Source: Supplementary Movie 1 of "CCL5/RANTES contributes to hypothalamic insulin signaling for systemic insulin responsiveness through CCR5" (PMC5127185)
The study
The authors use knockout mice, hypothalamic tissue and cultured mouse neurons to test whether the chemokine CCL5 and its receptor CCR5 play a part in insulin signalling and glucose handling in the hypothalamus.

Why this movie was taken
It is the live recording of the glucose transporter GLUT4 in a primary hypothalamic neuron from a wild-type mouse, treated with insulin (10 nM in the paper's other neuron culture experiments; the dose for this movie is not stated). Companion movies show a CCR5 knockout neuron with insulin and a wild-type neuron with CCL5. The neuron was transfected with a GLUT4-GFP plasmid, so green marks the tagged GLUT4; no other marker is shown. Single panel with plain grey bars at the sides. There is no printed clock, label or scale bar; the frame interval, total duration and the moment of insulin addition are not given. The movie was identified from file order and the text, as the frames carry no label.

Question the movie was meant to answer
How does GLUT4-GFP behave over time, in the cell body and neurites, in a wild-type hypothalamic neuron exposed to insulin?

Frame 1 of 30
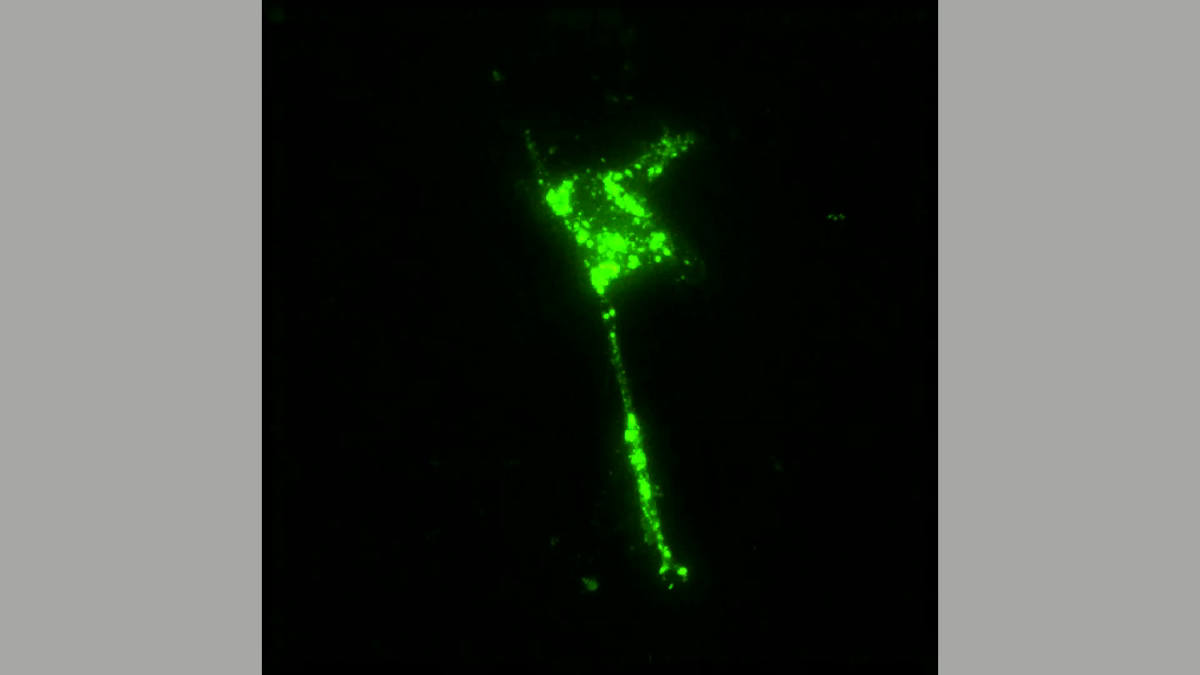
This hypothalamic neuron is holding most of its tagged GLUT4 in vesicles and larger membrane compartments. GLUT4-GFP fills the cell body as separate puncta and dense clusters, some crowded at the base of the long neurite, around a dimmer area that is probably the nucleus. The long neurite carries a few small puncta in its thin first stretch, then large clusters farther out and a small group at the tip. Shorter processes hold scattered puncta, and no continuous bright rim marks the plasma membrane.

In muscle and fat, insulin acts through its receptor, IRS proteins, PI3K and Akt, which inhibits the Rab-GAP AS160 (TBC1D4), so stored GLUT4 vesicles move to the surface and fuse, raising glucose uptake. Some neurons also express GLUT4 and appear to use a similar route. In a neuron, vesicles may also ride microtubule motors along neurites. The study asks whether CCL5 acting on CCR5 supports this signalling, and this wild-type cell gives the reference response to insulin.

Whether insulin is already present is unknown, so this may not be a resting state. The brightest clusters could be storage compartments, Golgi or endosomes, or partly a result of overexpression. GFP alone cannot separate inserted transporter from vesicles just beneath the membrane.

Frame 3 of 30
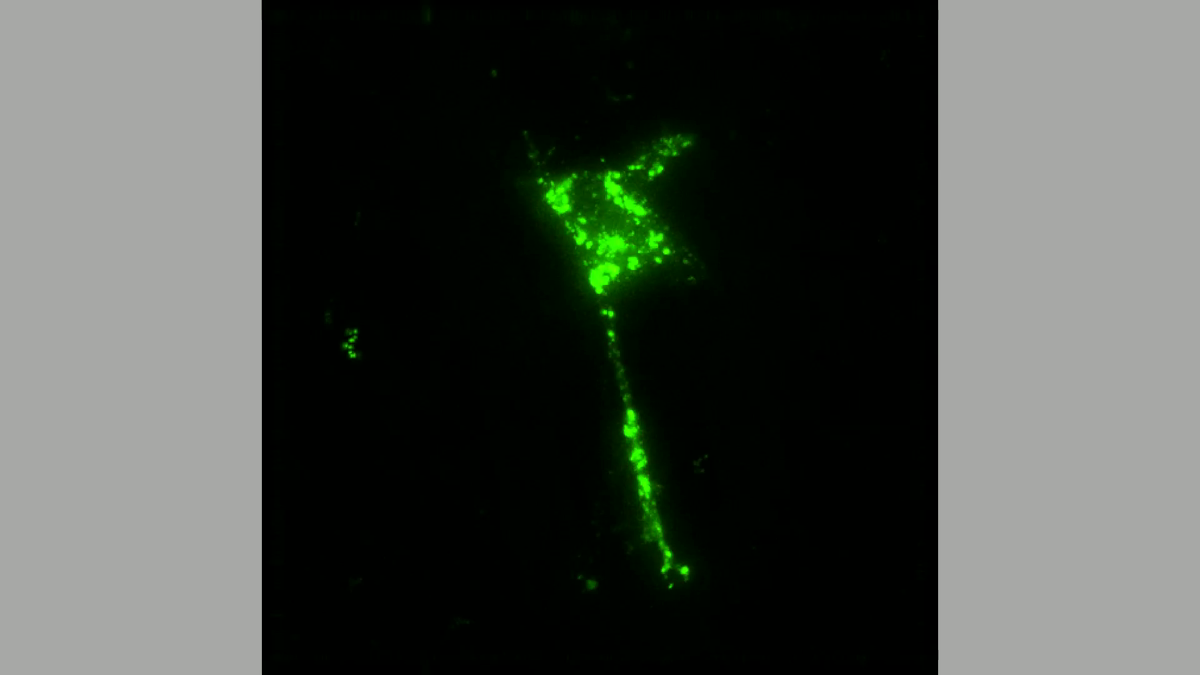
The neuron is keeping its large GLUT4 stores almost in place while the smaller carriers around them shift. The big clusters in the cell body and at the neurite base hold their positions, and the pair of puncta just past the base only turns slightly, so these are probably anchored or slow compartments rather than vesicles in fast transit. The outer clusters sit about 1% of the neurite's length nearer the cell body, too little yet to call movement. Between the stores, small puncta in the cell body and along the thin neurite change arrangement from frame to frame, which fits short-range vesicle traffic, though the spacing is too coarse to track any one vesicle or give it a direction.

GLUT4-GFP is also about a tenth dimmer, and the cluster at the cell body's upper corner, beside the thin process, looks looser, with separate puncta now resolved. Vesicles leaving that store could do this, but bleaching or a small focus change would too, since the dimming is widespread. No surface rim has appeared, so net insertion in response to insulin is not shown.

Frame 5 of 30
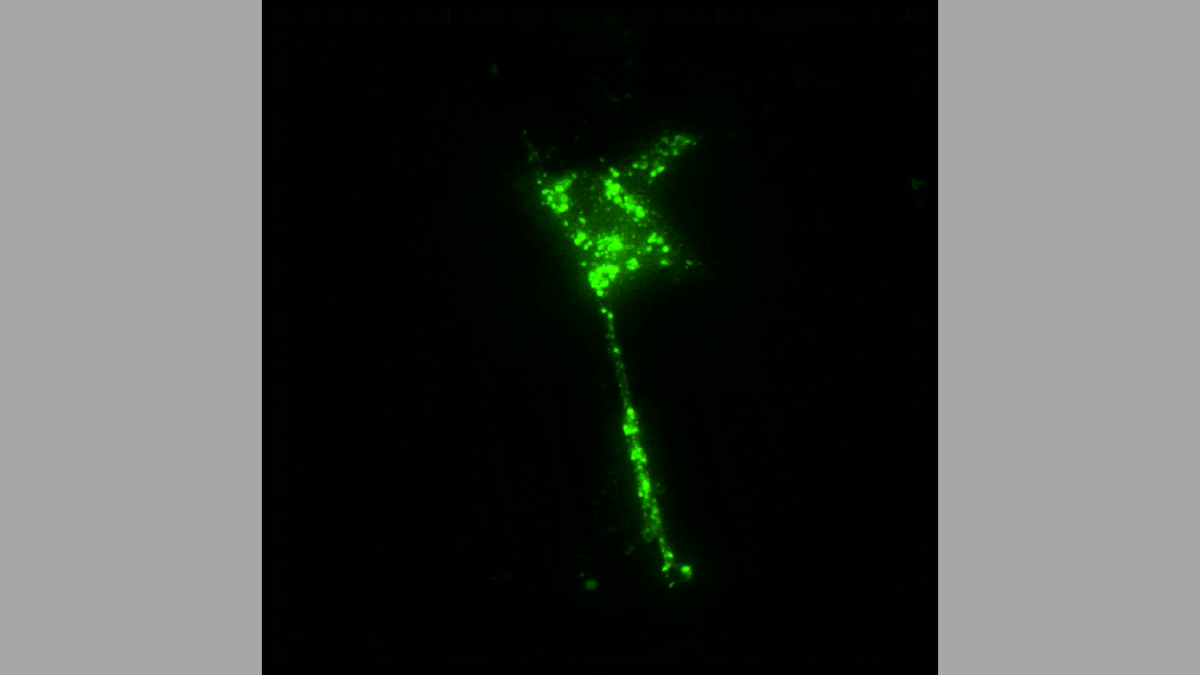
The neuron still holds its GLUT4 in the same internal stores, and these now look like groups of separate round compartments rather than solid masses. The cluster at the neurite base has opened into a ring of puncta with dim gaps, and the corner and outer-neurite clusters break up similarly, the outer ones edging slightly closer to the cell body. The densest parts were saturated in the first frames and are now much less so, while GLUT4-GFP dims across the cell, so bleaching could explain much of this; dispersal of vesicles from the stores is possible but not shown.

Small carriers remain mobile in the thin neurite. A brighter punctum appears partway along it while the one nearer the cell body is still visible and then fades, so this looks like a second vesicle, or a split, rather than one vesicle's outward run. The pair just past the base also begins to separate lengthwise, the outer punctum moving a little away from the cell body. No surface rim has formed, so there is still no visible sign of net insulin-driven insertion, although GFP dimming alone would not reveal transporter spread thinly over the membrane.

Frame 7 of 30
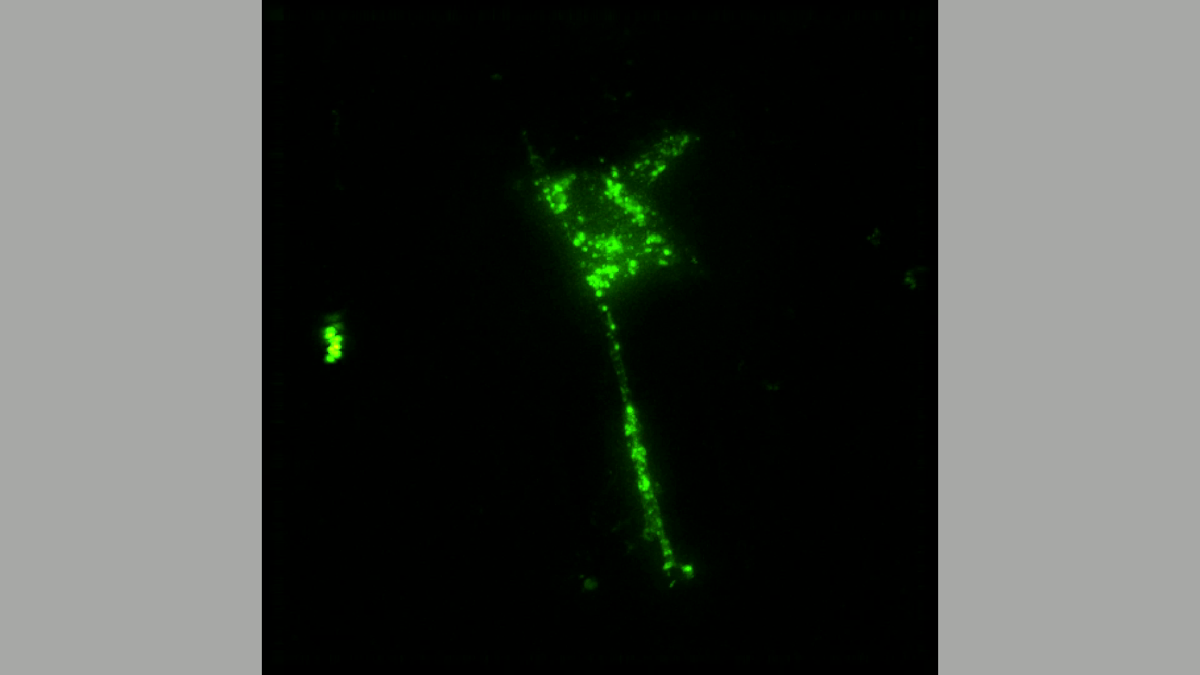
The neuron is now moving at least one GLUT4 carrier outward along the thin neurite. Of the pair of puncta just past the base, the inner one stays almost still while the outer one shifts a little farther from the cell body at each step, so the gap between them widens. A steady, one-way shift fits slow or intermittent transport, probably by a microtubule motor, better than random jitter, though identity between frames is inferred. A third punctum farther along does not join this run; it edges slightly back toward the cell body, as the outer clusters do, and is perhaps a paused vesicle carried by the neurite shaft.

The store at the neurite base is also being rearranged: its ring has lost its compact shape and spread into a looser group, while other cell-body clusters hold their positions. Compartments may be separating or leaving, but none can be followed from this store into the neurite. No surface rim has formed, so insulin-driven insertion remains unshown. The bright clump beside the cell drifted in from outside and is not GLUT4 released by this neuron.

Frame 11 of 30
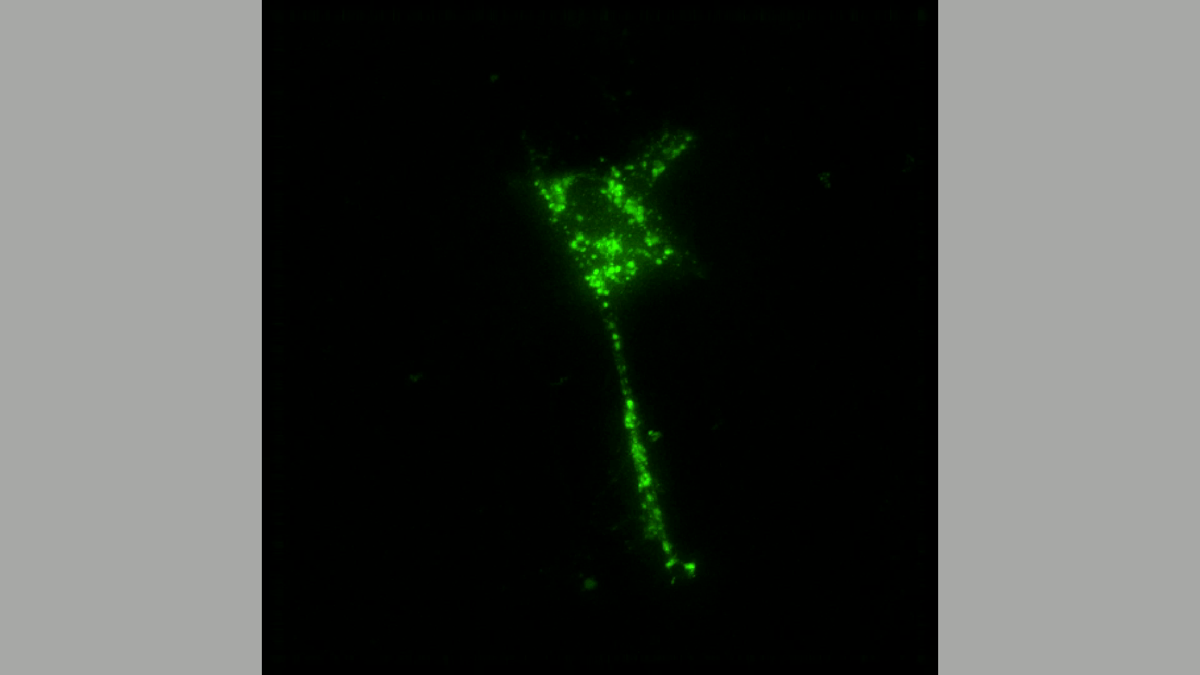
The neuron continues to carry GLUT4 outward along the thin neurite, in uneven steps. The carrier noted earlier advances, nearly holds still for a few frames, then moves on until it sits close to the third punctum, while the one nearest the cell body stays behind. A run, pause and run like this fits a vesicle that intermittently engages a microtubule motor, assuming it is the same vesicle throughout. Fainter puncta now dot the gap behind it. The outer clusters and neurite tip shift slightly toward the cell body while the cell body itself stays in place. This points to the neurite shortening rather than stage drift, and the carrier's advance runs against it.

In the cell body, the group along the side edge opens into a ring of puncta and the base store loosens further, suggesting local rearrangement rather than export. A faint line now follows part of the upper margin, but it is too short and dim to show insulin-driven insertion. The speck beside the outer neurite drifted in and is not a new branch.

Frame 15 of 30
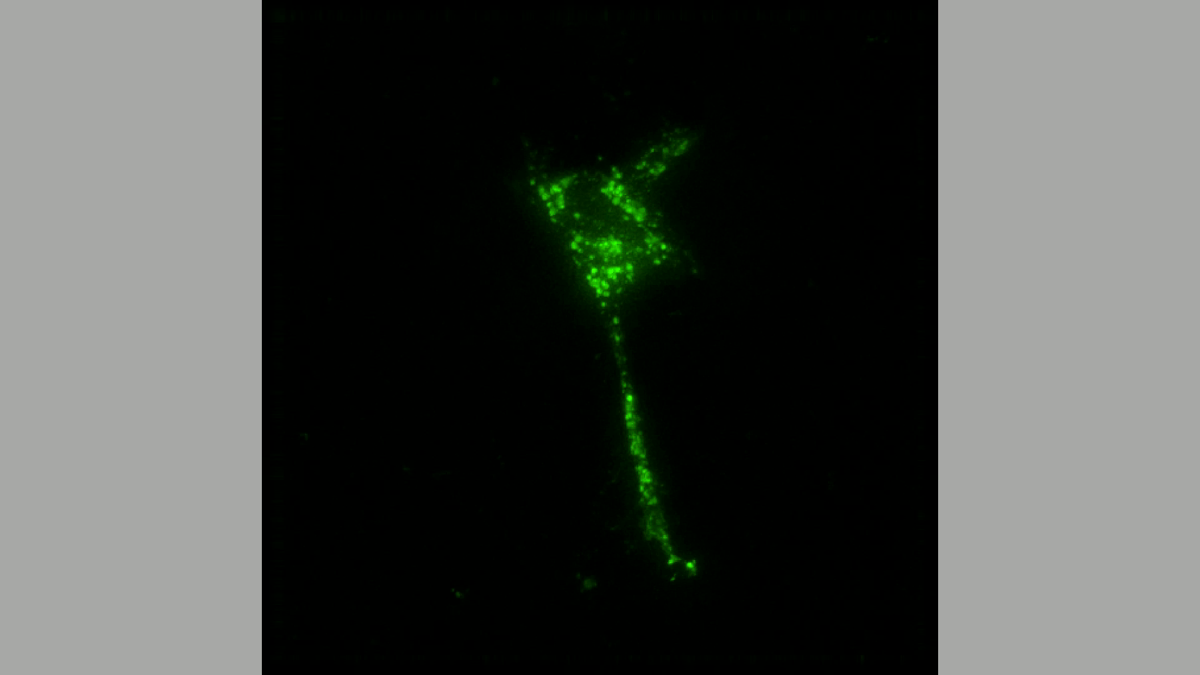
The neuron's GLUT4 traffic in the thin neurite now looks less one-directional. The advancing carrier and the third punctum give way to a single bright spot that holds for about two frames, as if they met, overlapped or fused. That spot is then replaced by two weaker puncta, one slightly farther out and one closer to the cell body. A split with one part moving back, or a new vesicle arriving from the base, would both fit, so my earlier picture of steady outward transport was too simple. The punctum at the neurite's very base stays put throughout.

The outer clusters and tip shift slightly further toward the cell body while the cell-body stores hold position, which favours mild neurite shortening over stage drift.

The cell-body stores remain large, with only local reshuffling within the groups. No continuous surface rim has formed, so net insulin-driven insertion is still not shown.

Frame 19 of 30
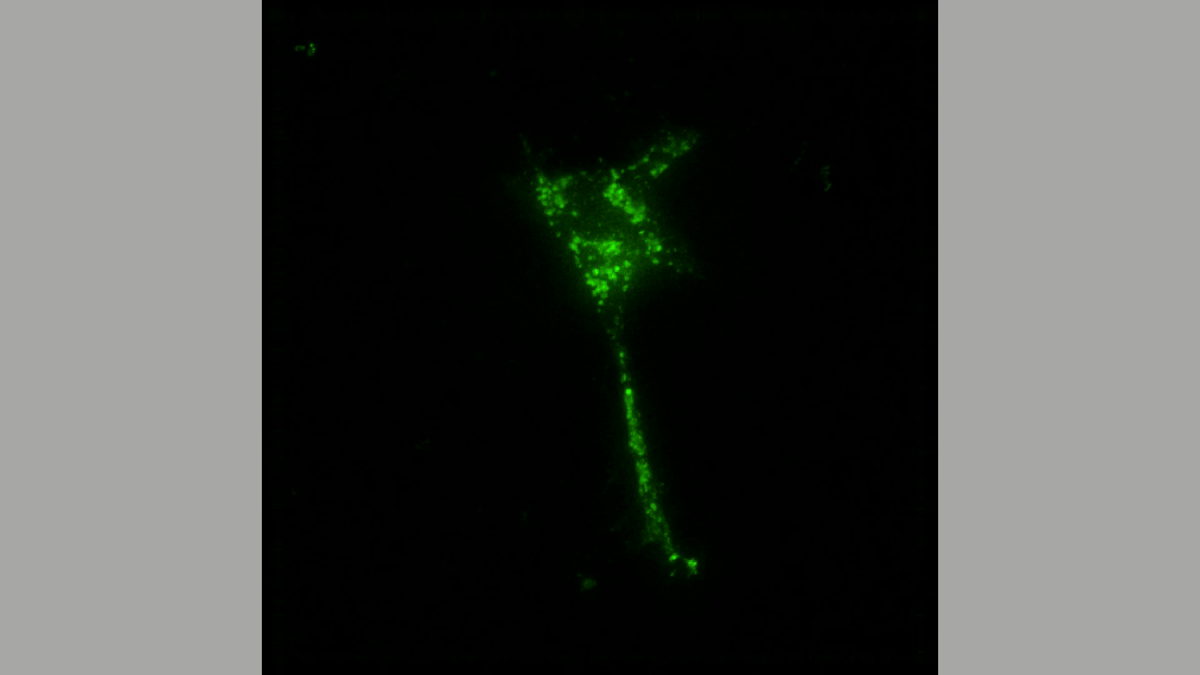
The neuron keeps moving a small GLUT4 carrier in the thin neurite by pause and run, while the base of that neurite begins to widen. The punctum at the very base holds its place for two more frames, gains a neighbour, and is then no longer clear as the base store's edge spreads out to it. Around this point the puncta, earlier in single file, lie along both sides of a broadening funnel, as if the cell body were extending into the neurite. Farther out, a single punctum holds still for three frames and ends up farther out, as expected if it re-engaged a motor, though a different vesicle could have replaced it.

The bright compartment at the near end of the outer clusters moves toward the cell body, and two small puncta just ahead of it shift by about the same amount. That shared motion suggests the neurite shaft is carrying them, not separate motors pulling each one. The tip moves less, so the shortening is uneven and centred on the thin stretch.

The cell body keeps its main GLUT4 stores, and the short side process shows a few more separate puncta. Still no surface rim: the movie shows trafficking, not net insertion.

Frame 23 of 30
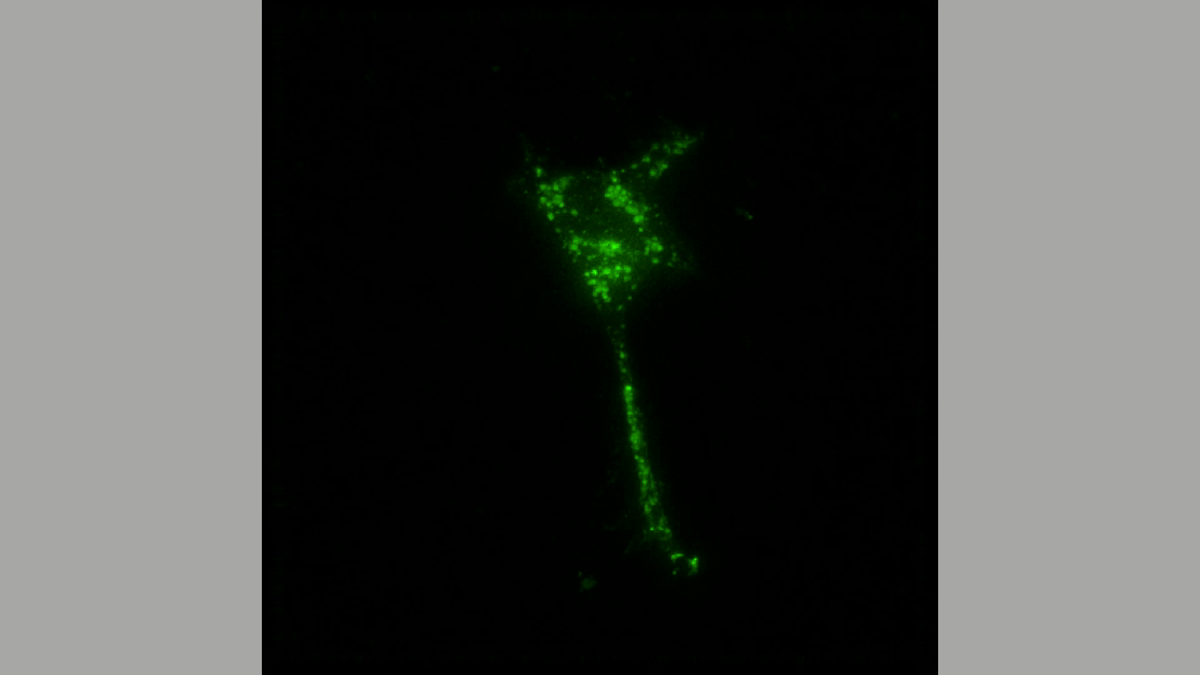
The neuron is rearranging its GLUT4 stores internally while traffic in the thin neurite is mostly paused. In the cell body, the store at the neurite base separates into two groups with a dim gap between them. The corner store loosens, and one compartment now sits apart toward the thin process, perhaps having left it. Both suggest local sorting or short-range movement, though continued GFP dimming also makes separate compartments easier to see. Below the base store the neurite stays funnel-shaped, with faint small puncta scattered along both sides.

The leading punctum in the thin neurite moves slightly outward, then stalls. Afterwards it shifts slightly back, as do the punctum ahead of it and the bright compartment at the near end of the outer clusters. Stalled vesicles and large store moving together supports shortening of that segment, with paused cargo carried along. Near the tip, GLUT4 thins out late in the interval, leaving a gap before the tip group, through vesicle movement or focus change.

No continuous surface rim appears, so net insertion remains unshown.

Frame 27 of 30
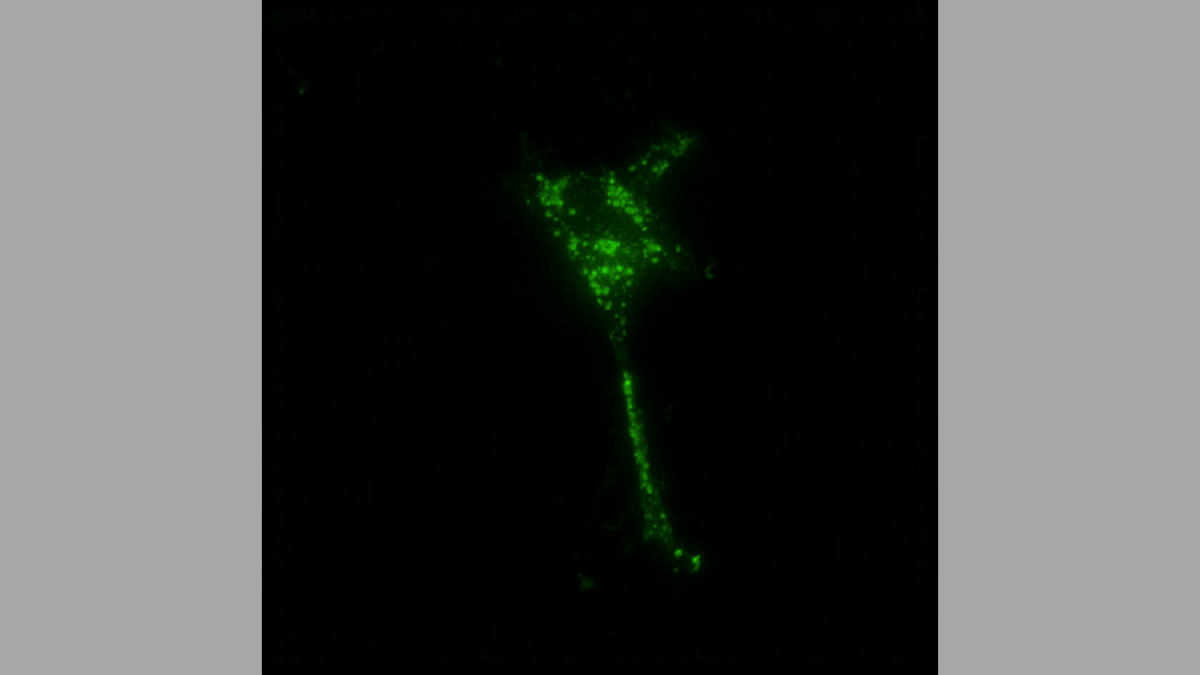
The neuron resumes outward GLUT4 traffic in the thin neurite, and one carrier appears to reach the outer stores. The leading punctum, stalled earlier, is farther out in each of two successive frames and then lies against the inner edge of the bright compartment at the near end of the outer clusters. It remains visible there as a small bump, so docking or simple contact fits better than fusion. The punctum that had stood ahead of it is no longer separate, so which of the two now touches the compartment is uncertain. The compartment shifts slightly toward the cell body, but much less than the carrier moves, so shortening alone does not explain the meeting.

Behind it, more small puncta fill the funnel below the base store, lining both its sides and leaving a dim gap before the outer clusters. This fits carriers entering from the cell body, or the cell body itself extending into the neurite with its vesicles; none can be traced to a particular store.

The compartment I suggested had left the corner store now lies closer to it again, favouring local shuffling over departure. The speck beside the side process drifted in from outside and is not released GLUT4. With no continuous surface rim, insulin-driven net insertion remains unshown.

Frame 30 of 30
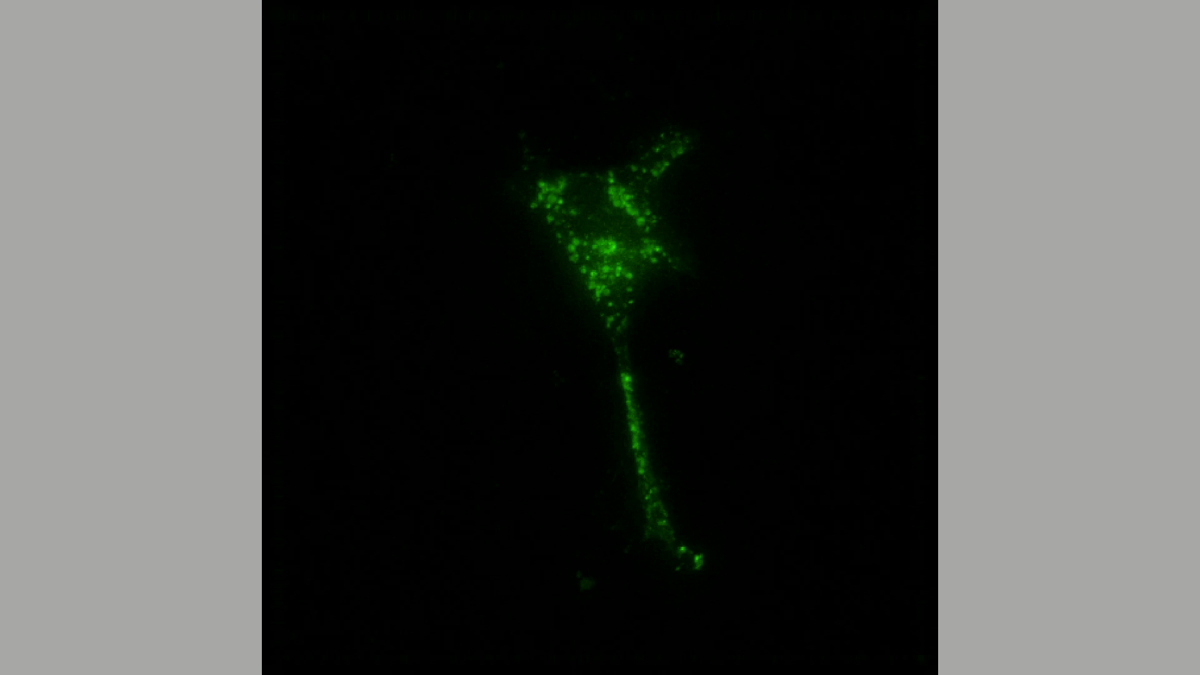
The neuron ends the movie with its GLUT4 still mostly in internal stores, and outward traffic in the thin neurite is paused again. Small puncta stay crowded in the funnel below the base store without crossing into the dim gap, so none of them has been seen to travel on. The carrier resting on the inner edge of the outer clusters stays distinct for one more frame and then blends into the bright compartment, which continues a slow shift toward the cell body. Nothing re-emerges, which fits docking or fusion but does not rule out overlap. Beyond it, puncta regroup from frame to frame, and faint lines edge the flared part before the tip. These could be surface membrane or thin tubules, but are too weak to show insertion.

Across the movie, this wild-type cell shows intermittent, mostly outward neurite traffic, shortening of the thin neurite stretch with widening of its base, and local reshuffling of lasting stores, without a clear surface rim. The balance of GLUT4-GFP between cell body and outer neurite hardly changes. With no known insulin time or untreated baseline, the movie alone cannot attribute this movement to insulin.

